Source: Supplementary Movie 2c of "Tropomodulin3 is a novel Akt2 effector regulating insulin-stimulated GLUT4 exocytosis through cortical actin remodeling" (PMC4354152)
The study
The authors use cultured mouse 3T3-L1 adipocytes to test whether Tropomodulin 3 (Tmod3), a protein that caps the pointed ends of actin filaments, has a role in the response of fat cells to insulin, including actin remodelling and delivery of the glucose transporter GLUT4 to the cell surface.

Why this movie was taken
It is the no-insulin (mock, basal state) recording for one Tmod3 variant. Endogenous Tmod3 is knocked down by shRNA and an shRNA-resistant mutant, S71D, is put back; its serine 71 is changed to aspartate to mimic phosphorylation. The series has matching mock and insulin movies for other conditions. Live cells express Lifeact-tdTomato (red), which labels F-actin. Imaging is by TIRF microscopy, which shows only about the 200 nm nearest the coverslip, so the view is of the underside of the cell. Cells were serum starved for 2 h and kept at 37 °C. Single panel, one image every 15 s for 30 min. No clock or scale bar is visible in the frames supplied.

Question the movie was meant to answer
How does F-actin at the cell edge and on the ventral surface behave over 30 min without insulin in a cell carrying this Tmod3 variant?

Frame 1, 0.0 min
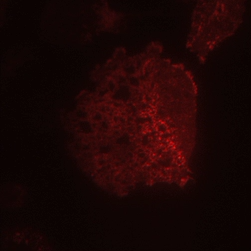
This adipocyte rests on a cortical actin mesh beneath its plasma membrane, and Lifeact-tdTomato reports the F-actin lying within about 200 nm of the coverslip. Filaments grow mainly at their barbed ends and lose subunits at their pointed ends. Tmod3 caps pointed ends, most tightly on tropomyosin-coated filaments, so it helps set how stable and long they are. In fat cells generally, insulin acts through PI3K and Akt to remodel this cortex while GLUT4 vesicles dock and fuse there. S71D puts a permanent negative charge where phosphate would sit, so this recording asks whether that change alone alters actin without insulin.

The starved cell starts out polarized. Much of its underside carries an open mesh around F-actin-poor gaps, probably where lipid droplets or other organelles press close, or where the membrane lifts out of TIRF range. A band of dense puncta and small rings, perhaps adhesion- or podosome-like actin, borders a smooth, thin-looking sheet. That sheet ends in a convex margin with an F-actin-rich stretch, resembling a lamella with a lamellipodial edge; the opposite side is lobed and dimmer. A concave edge with short spikes at its corner suggests tension between anchored points. Whether any margin is advancing cannot be judged from one frame.

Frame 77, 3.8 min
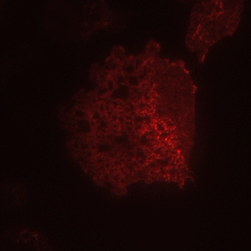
The adipocyte keeps its overall architecture while its actin turns over locally, as expected of a starved cell with ongoing filament assembly and loss but no strong stimulus. The larger F-actin-poor gaps persist in nearly the same arrangement, which favours stable obstacles such as lipid droplets or lasting lifts of the membrane over transient holes in the mesh. Around them, the dense band stays put, but its puncta and small rings brighten, fade and regroup between successive views, so the zone outlasts its individual actin structures.

The margin changes more. The F-actin-rich stretch bordering the smooth sheet breaks from a nearly continuous rim into separate segments and flattens slightly between them, without a clear advance. Local assembly there has probably weakened, or short stretches have begun to retract. At the concave corner, the actin-rich tip thins and the spikes give way to a curved process, perhaps as an anchor point remodels. With S71D present, this shows basal turnover, not an insulin-like burst of edge actin so far.

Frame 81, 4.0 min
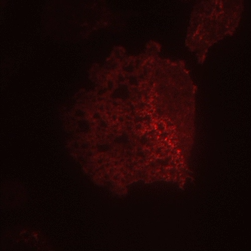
The adipocyte barely changes its cortex over this short step, as expected when the larger framework is anchored and most fine actin structures last longer than 15 s. In the dense band, the prominent ring of F-actin keeps its outline around the small gap, and the strongest puncta stay put. One of these sits at the border with the smooth sheet, just above the concave corner. The larger F-actin-poor gaps also hold their positions.

At the margin of the smooth sheet, the F-actin-rich segments remain in the same places without clear advance or retraction, so this step does not support the retraction suggested earlier. The curved process at the concave corner persists. Lifeact signal drops by about 15% in this cell and in its neighbour alike, while fine detail is kept, so a change of illumination is far likelier than a loss of F-actin. S71D therefore shows no edge burst here, though without matched controls its effect on turnover cannot be judged.

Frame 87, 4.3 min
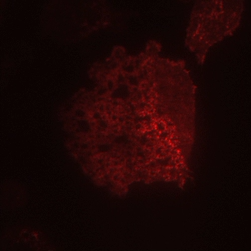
The adipocyte keeps its basal cortex, and the clearest local change is at the concave corner. There the curved process fades to short, faint spikes while Lifeact signal rises across the underside. A general dimming therefore cannot explain its loss: the process probably disassembled, retracted or lifted beyond the TIRF field.

The rise, about 20%, is shared by the neighbouring cell and reverses the drop 15 s earlier, so recovered illumination explains it better than a wave of actin assembly. Under it, the dense band hardly changes. The prominent ring still encloses the same small gap and the brightest puncta keep their places, while some smaller rings and puncta regroup around stable larger gaps. This is continued turnover on a persistent framework.

The segmented margin of the smooth sheet, with its outward tip, neither advances nor retracts clearly, so S71D still shows no insulin-like edge burst here.

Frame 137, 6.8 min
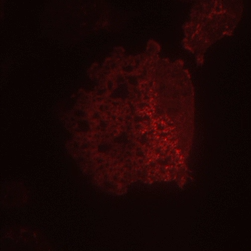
The adipocyte withdraws part of its smooth sheet instead of extending it. The outward actin-rich tip on the upper convex edge fades by about 4.8 min, and the shoulder around it pulls back by roughly 2% of the cell's width by 6.8 min, while the edge below hardly moves. A short, thin rim then forms on the withdrawn shoulder. Loss of edge F-actin probably let this stretch retract before assembly resumed there. So the segments noted earlier did precede a small, local retraction.

A faint streak with puncta also crosses the lower sheet near the margin around 4.8–5.3 min and disperses, perhaps brief cortical assembly or a small fold.

In the dense band, the prominent F-actin ring changes outline repeatedly and ends with a looser wall of puncta around a smaller gap. Local assembly and loss could rework this wall while the larger gaps beyond it hold their positions. At the concave corner, short spikes remain, suggesting a lasting attachment. S71D still accompanies local remodelling here, without an insulin-like burst of edge actin.

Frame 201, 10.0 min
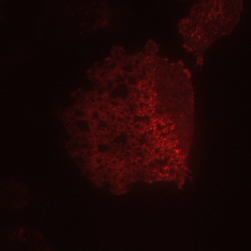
The adipocyte keeps assembling F-actin at selected stretches of its edge without spreading. On the shoulder of the smooth sheet, the thin rim thickens and brightens over about three minutes, while the convex margin below stays almost still. Assembly there may be balanced by rearward flow, or a small ruffle may be building; one intensity signal cannot separate these. Along the lobed top edge, one rounded lobe crumples to a narrower tip as its neighbour fills out and gains Lifeact signal, so protrusion and withdrawal are local and uncoordinated.

Within the dense band, the prominent ring loosens further. An elongated F-actin-poor gap clears between the band's upper and lower parts, and another opens near its base, where puncta are lost. The strongest cluster beside the sheet dims around 8.9 min, then recovers in place, suggesting an anchored site. The larger gaps in the mesh persist. With S71D and no insulin, edge actin increases only locally.

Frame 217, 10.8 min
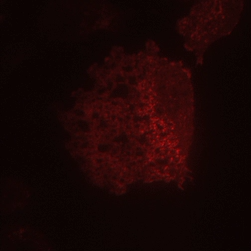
The adipocyte keeps its basal framework while F-actin is redistributed on a small scale at the border between the dense band and the smooth sheet. The strongest cluster stays bright until about 10.5 min, when a second punctum stands out just behind it. In the next 15 s the cluster loses about a fifth of its signal. The neighbouring cell dims in the same step, so illumination exaggerates the fall, but the cluster drops further than its surroundings. Some F-actin was probably lost or lifted there; its recovery from an earlier dip means this need not be lasting disassembly.

The lower part of the sheet gains faint puncta and slightly more signal relative to the rest of the cell, perhaps through new cortical assembly or closer contact with the coverslip. The shoulder rim weakens without the margin advancing, so its earlier thickening led to no lasting protrusion so far. The larger gaps and corner spikes persist. S71D still shows no insulin-like edge burst.

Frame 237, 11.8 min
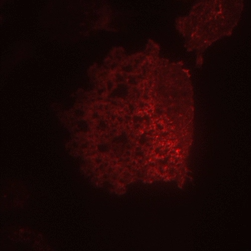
The adipocyte shifts F-actin between sites in its ventral cortex while keeping the same footprint. The strong cluster beside the smooth sheet regains its brightness in place within about 30 s and stays bright, so its earlier fall was not lasting disassembly, which supports an anchored site. Meanwhile the upper dense band gradually loses puncta, and the wall of the gap just below it, crisp at first, loosens. Because the cluster brightens as these dim, bleaching or focus alone is an unlikely cause; local filament loss or lifting from the coverslip probably contributes.

In the lower sheet, fine oblique lines emerge near the margin by the end, perhaps thin bundles or shallow membrane folds. The shoulder rim, which had been weakening, condenses into a short, bright, jagged patch, probably a small ruffle or retraction remnant, since the edge does not advance. A top lobe sharpens to a narrow tip. With S71D, basal remodelling continues without widespread edge assembly.

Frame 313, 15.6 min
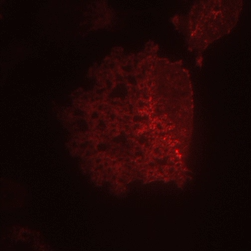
The adipocyte flattens the F-actin pattern in the lower part of its dense band while keeping bright sites at the border with the smooth sheet. From about 13.7 min, puncta and small rings behind this border fade, leaving a narrower line of bright sites. Total Lifeact signal there falls only slightly, so filaments are probably spreading more evenly rather than being lost outright. The upper band holds and looks brighter by 15.0 min, so its earlier loss of puncta was not progressive.

The strong cluster grows until about 13.3 min and keeps its place, while a second punctum strengthens just beside it and nearly matches it by 15.6 min. Assembly at a second site is likelier than division of the first, which does not move; the site looks anchored.

On the shoulder, the jagged actin patch spreads down the edge by 13.1 min, then thins to a fine, beaded rim without advance, which fits a transient ruffle. The oblique lines in the lower sheet also disappear. The larger gaps persist, and S71D still shows only local, reversible edge assembly.

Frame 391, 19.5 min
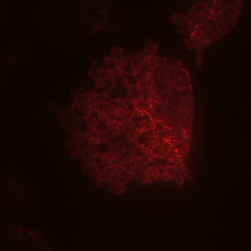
The adipocyte moves its most conspicuous ventral F-actin away from the old strong site and into new puncta nearby. The paired puncta at the sheet border stay bright until about 16.9 min, then fade; by 19.5 min only one weaker punctum remains, at nearly the same position. The site may still be anchored, but its actin load is clearly temporary. General bleaching cannot fully explain the loss, because a separate cluster strengthens just behind the border over the last minute.

In the lower sheet, a new patch of puncta appears near the margin by 18.8 min and persists, while the adjoining edge fills out slightly. Local assembly, or closer contact of the membrane with the coverslip, could produce both. Elsewhere, the beaded rim brightens briefly midway along the convex edge, then fades without advancing.

The larger gaps persist, so the framework still outlasts this turnover. With S71D and no insulin, edge growth remains small and local.

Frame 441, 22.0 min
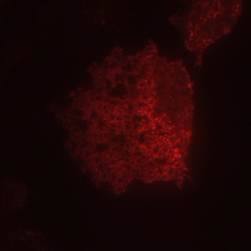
The adipocyte moves its strongest ventral F-actin first to the middle of the dense band, then back to its old border site. The cluster just behind the sheet border fades by about 20.3 min, so it was as temporary as the paired puncta. As it fades, a wedge-shaped cluster brightens on the mid-band wall, stays bright until about 21.3 min, then breaks into separate puncta, as does the continuous wall above it. The lower band meanwhile fills with fine, closely spaced puncta.

The strong site at the border, which lies just above the concave corner, had fallen to a low point near 20.3 min. It brightens again in the same place from about 21 min and is prominent by 22.0 min. Reloading in place supports a site that favours repeated assembly.

The patch in the lower sheet persists and now nearly joins the dense band, so the punctate cortex has probably encroached on the smooth sheet there, by new assembly or closer contact with the coverslip. The rim brightens along the upper convex edge around 20.8–21.1 min, then shrinks mainly to one bright spot without clear advance. Fine spikes stand out at the corner, and the larger gaps persist. S71D still shows no insulin-like edge burst.

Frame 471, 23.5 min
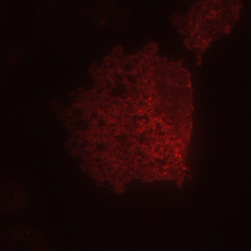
The adipocyte withdraws the F-actin puncta that had spread into the lower smooth sheet, so the encroachment at 22.0 min receded. Between 22.2 and 22.8 min the patch near the margin disperses, and a smoother strip again separates the dense band from the edge. This probably reflects local disassembly or lifting from the coverslip, since nearby puncta remain bright and the outer edge barely moves. The retreat is partial: the strip keeps more F-actin than it had early in the recording.

The strong site just above the concave corner fades until about 22.8 min, then recovers fully in place by 23.5 min, supporting a favoured site of repeated assembly. Higher in the band, puncta thin out gradually, leaving a compact mid-band group on either side of the elongated gap. The whole field, neighbouring cell included, is about 10% dimmer at the end, so illumination exaggerates this later loss.

On the upper convex edge, the bright spot peaks near 22.5 min, then gives way to a short, weaker rim without advance. The larger gaps and corner spikes persist, and S71D still shows only local, reversible remodelling.

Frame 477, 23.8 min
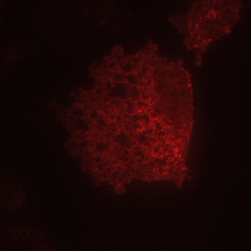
The adipocyte keeps its ventral framework and footprint over this single 15 s step, while Lifeact signal rises by about 15% across the mesh, the smooth sheet and the band. The neighbouring cell brightens by nearly as much, and the detail does not sharpen, so brighter illumination explains the rise, not cell-wide filament assembly. It also supports the view that part of the thinning at 23.5 min was optical.

Local change beyond this is slight, as expected over such a short time. A punctum on the wall above the elongated mid-band gap strengthens a little more than its surroundings, and the strong site just above the concave corner stays bright in place, consistent with a favoured site of assembly. On the upper convex edge, the short rim stays weak around its spot even as the cell brightens. The margin does not advance, and S71D still shows no insulin-like edge burst.

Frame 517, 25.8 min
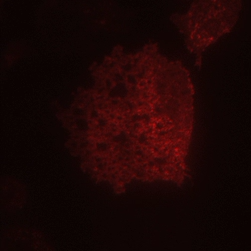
The adipocyte thins one part of its compact mid-band F-actin group while reloading another, and keeps the surrounding framework. The puncta below and to the lobed side of the elongated mid-band gap are bright until about 24.5 min and largely gone by 25.0 min. The punctum on the opposite wall brightens to a peak near 24.8 min and weakens only modestly by the end; most of its apparent fading comes from a last step in which the whole field, neighbouring cell included, dims. Because nearby sites change at different times, local assembly and disassembly, or lifting from the coverslip, are likelier than one optical change.

Nearer the sheet, puncta persist and by 25.8 min encircle a small F-actin-poor gap, and a small ring stands out in the upper band. Thin, faint strands cross the smooth sheet from about 25.5 min, perhaps fine bundles or shallow folds. The strong site just above the concave corner keeps its brightness and place.

The bright spot on the upper convex edge fades to a faint, beaded rim without clear advance. With S71D, edge assembly therefore remains weak and local without insulin.

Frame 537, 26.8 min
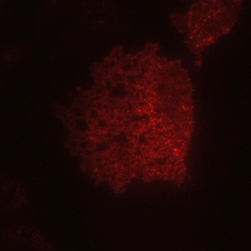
The adipocyte assembles F-actin at new sites within its smooth sheet, where thin strands had just appeared, while its outer edge stays put. From 26.3 min, a short row of puncta crosses the sheet and a small patch appears just inside the convex margin. The row fades within about 30 s, but the patch stays in place and brightens by 26.8 min, when a looser group also forms lower along the margin. Local nucleation of short-lived cortical actin, or small folds pressing onto the coverslip, could explain this. Because the puncta are so localized, a focus change is unlikely.

Near the concave corner, the strong site condenses from a stacked pair into one bright punctum in place. The punctum above the elongated mid-band gap regains its strength by about 26.3 min, so its earlier weakening was brief. The small ring in the upper band opens into separate puncta by the end. The upper rim weakens, and the larger gaps persist. With S71D and no insulin, assembly near the margin remains patchy and produces no clear advance.

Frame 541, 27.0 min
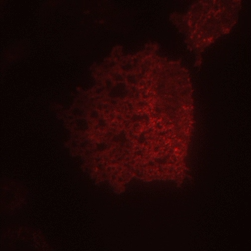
The adipocyte keeps its framework and footprint over this 15 s step, while one bright F-actin punctum above the elongated mid-band gap weakens beyond the general change. Lifeact signal drops by about 15% across the cell and by a similar fraction in its neighbour without loss of detail, so illumination accounts for the broad dimming. Allowing for that, the punctum on the lobed side of this wall still loses about 15%, but the group on its sheet side holds. Some local disassembly, or lifting from the coverslip, is therefore likely at that one point.

The small patch inside the convex margin is still strengthening relative to the rest of the cell, so this recently assembled actin has outlasted the row of puncta that crossed the sheet. The punctum just above the concave corner also holds its strength at its favoured site, and short spikes remain at the corner. The larger gaps keep their positions and the margin does not advance, so S71D still shows no insulin-like edge burst.

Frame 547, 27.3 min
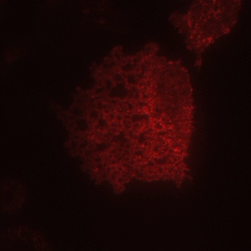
The adipocyte disperses the recently assembled F-actin patch just inside the convex margin of its smooth sheet, so that bright patch was also temporary. It holds through 27.1 min, then loses its bright core in the next 15 s step and spreads into a dimmer, broader area reaching the edge, and nearby puncta lower along the margin fade slightly. Because Lifeact signal rises across the rest of the cell in the same step, dimming cannot explain the loss; local disassembly or lifting from the coverslip is likely. The broad rise is shared by the neighbouring cell, so illumination causes it rather than cell-wide assembly.

Above the elongated mid-band gap, puncta brighten again by a little more than the cell around them, so the loss at 27.0 min was partial. The punctum just above the concave corner becomes weaker and less compact but keeps its favoured site. The larger gaps and outer edge stay put, and S71D still shows no insulin-like edge burst.

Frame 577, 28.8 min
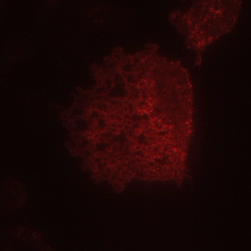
The adipocyte concentrates F-actin in a few small sites along the convex margin of its smooth sheet, without pushing that edge outward in this interval. Puncta appear along its lower stretch by 27.6 min, shift among themselves, and still form a distinct short row at 28.8 min, although illumination is lower then. This probably reflects repeated local nucleation, or small ruffles touching the coverslip. The upper rim is also beaded again, but only weakly.

In the upper dense band, puncta arrange into a small ring by about 28.6 min, near where an earlier ring had opened, so this area may favour ring assembly. The group above the elongated gap strengthens steadily and is bright along the whole wall by the end. The site just above the concave corner falls until about 28.0 min, brightens again at 28.5 min and falls once more. This swing remains when the shared brightness change of the field is allowed for, so F-actin at this site probably comes and goes.

The larger gaps and corner spikes persist. S71D still shows only local edge remodelling without insulin.

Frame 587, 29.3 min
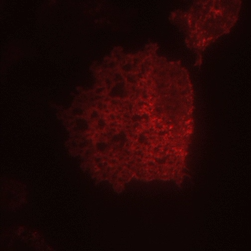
The adipocyte keeps F-actin concentrated along the lower convex margin of its smooth sheet while losing structure in the dense band, again without advancing. The short row of puncta at the margin persists throughout and becomes fuller by 29.3 min, so this site outlasts the patch that dispersed at 27.3 min. Continued local nucleation or a small ruffle held against the coverslip could sustain it. A compact punctum also brightens at the sheet border in the last 15 s.

The small ring in the upper band opens from about 29.0 min into scattered puncta, so this area may favour ring assembly but does not stabilize rings. The bright group above the elongated gap also weakens by 29.3 min, although illumination has recovered by then, so local disassembly or lifting is likely. Just above the concave corner, the strong site fades and its actin spreads into a short, dimmer group reaching toward the edge. The larger gaps and corner spikes persist, and near the end of the recording S71D still shows no insulin-like edge burst.

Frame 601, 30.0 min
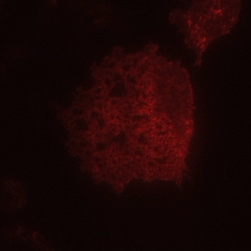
The adipocyte ends the recording on much the same framework and footprint, still redistributing F-actin over short distances. At the sheet border, the compact punctum that had just brightened shrinks by 29.8 min and is nearly lost by 30.0 min, while the puncta beside it form a loose ring around a small F-actin-poor gap. Local assembly and loss probably reshape this wall. The group just above the concave corner stays weak and diffuse, so that favoured site is again only intermittently loaded.

The row at the lower convex margin weakens slightly but persists, and the beaded upper rim becomes a finer, more continuous line without advancing. Lifeact signal falls broadly in the last step, including in the neighbouring cell, so lower illumination exaggerates the final loss; the signal shows no steady decline that would suggest bleaching.

Over 30 min, this S71D cell shows continual ventral turnover around lasting gaps, a lower sheet that gains puncta, and small edge changes, but no insulin-like burst. Whether S71D alters the basal rate requires the matched controls.

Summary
This adipocyte keeps a lasting ventral framework while its F-actin turns over locally. Filament assembly, disassembly and capping set such turnover; Tmod3 slows exchange at pointed ends, but it is not imaged here. At 0.0 min, Lifeact reports an open mesh with F-actin-poor gaps, a dense punctate band and a smooth sheet with an F-actin-rich convex rim. The rim breaks up by 3.8 min and the shoulder withdraws by about 2% of the cell's width by 6.8 min. A patch builds there by 10.0 min, spreads by 13.1 min, then thins. In the band, a strong site at the sheet border, just above the concave corner, peaks near 13.3 min and gains a second punctum beside it. It fades after 17 min, reloads in place several times from about 21 min and disperses by 29.0 min. Puncta enter the lower sheet from about 18.5 min, partly withdraw by 22.8 min and return, so this strip ends more punctate than it began. By 30.0 min the larger gaps and the footprint remain, the band is less contrasted and the rim is a fine line. Brightness jumps by 10–20% from image to image in all cells together, so most sudden general dimming or recovery reflects illumination. Signal does not decline overall, so bleaching is not evident.

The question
The movie answers the descriptive question clearly for this one cell. Without insulin, the edge remodels in small patches and does not spread: the footprint stays within a few per cent. The whole cell, gaps included, drifts slightly, which accounts for the apparent inward shift of the convex margin. With drift removed, the shoulder retracts early and partly refills, and the mid-convex edge bulges by only 1–2% of the cell's width in the second half. Ventral puncta and rings regroup throughout around lasting gaps.

The insulin movie of the S71D variant, a different cell, shows what is absent here. Its ventral puncta fade by about 3 min, F-actin-rich edges then spread as broad lamellae by about 7 min, and ventral signal rises to roughly 1.5–2 times its start. S71D alone therefore did not produce that response in this cell. In other work, Akt2 phosphorylates Tmod3 at Ser71 under insulin, and this regulates F-actin remodelling [PMC8095187]; on that basis a charge at this site seems insufficient here without other insulin signals, but one cell cannot establish it. The fine actin pattern is at least as stable over 1 min here as in the single mock cells with scrambled shRNA or S71A, so there is no sign of faster basal turnover. More cells and expression levels are needed.

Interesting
The larger F-actin-poor gaps persist for 30 min although their walls remodel. Lipid droplets or lifted membrane may exclude cortical actin. I am confident of the persistence, but not of its cause; a droplet dye with a membrane marker in TIRF would test it.

The strong border site above the concave corner brightens and fades at the same place for most of the recording. An adhesion or nucleation site may persist between bursts. I am fairly sure that it is one recurring site; imaging paxillin with N-WASP or Arp2/3, and inhibiting Arp2/3, could show what sustains it.

The dense band loses about a quarter of its contrast while its mean signal holds and the mesh and lower sheet gain signal. F-actin may be spreading more evenly across the underside. The neighbouring cell keeps its overall contrast, so a general optical cause is unlikely to explain everything, but its finest detail also softens somewhat and my confidence is moderate. A co-expressed membrane marker and the wild-type rescue would separate these explanations.

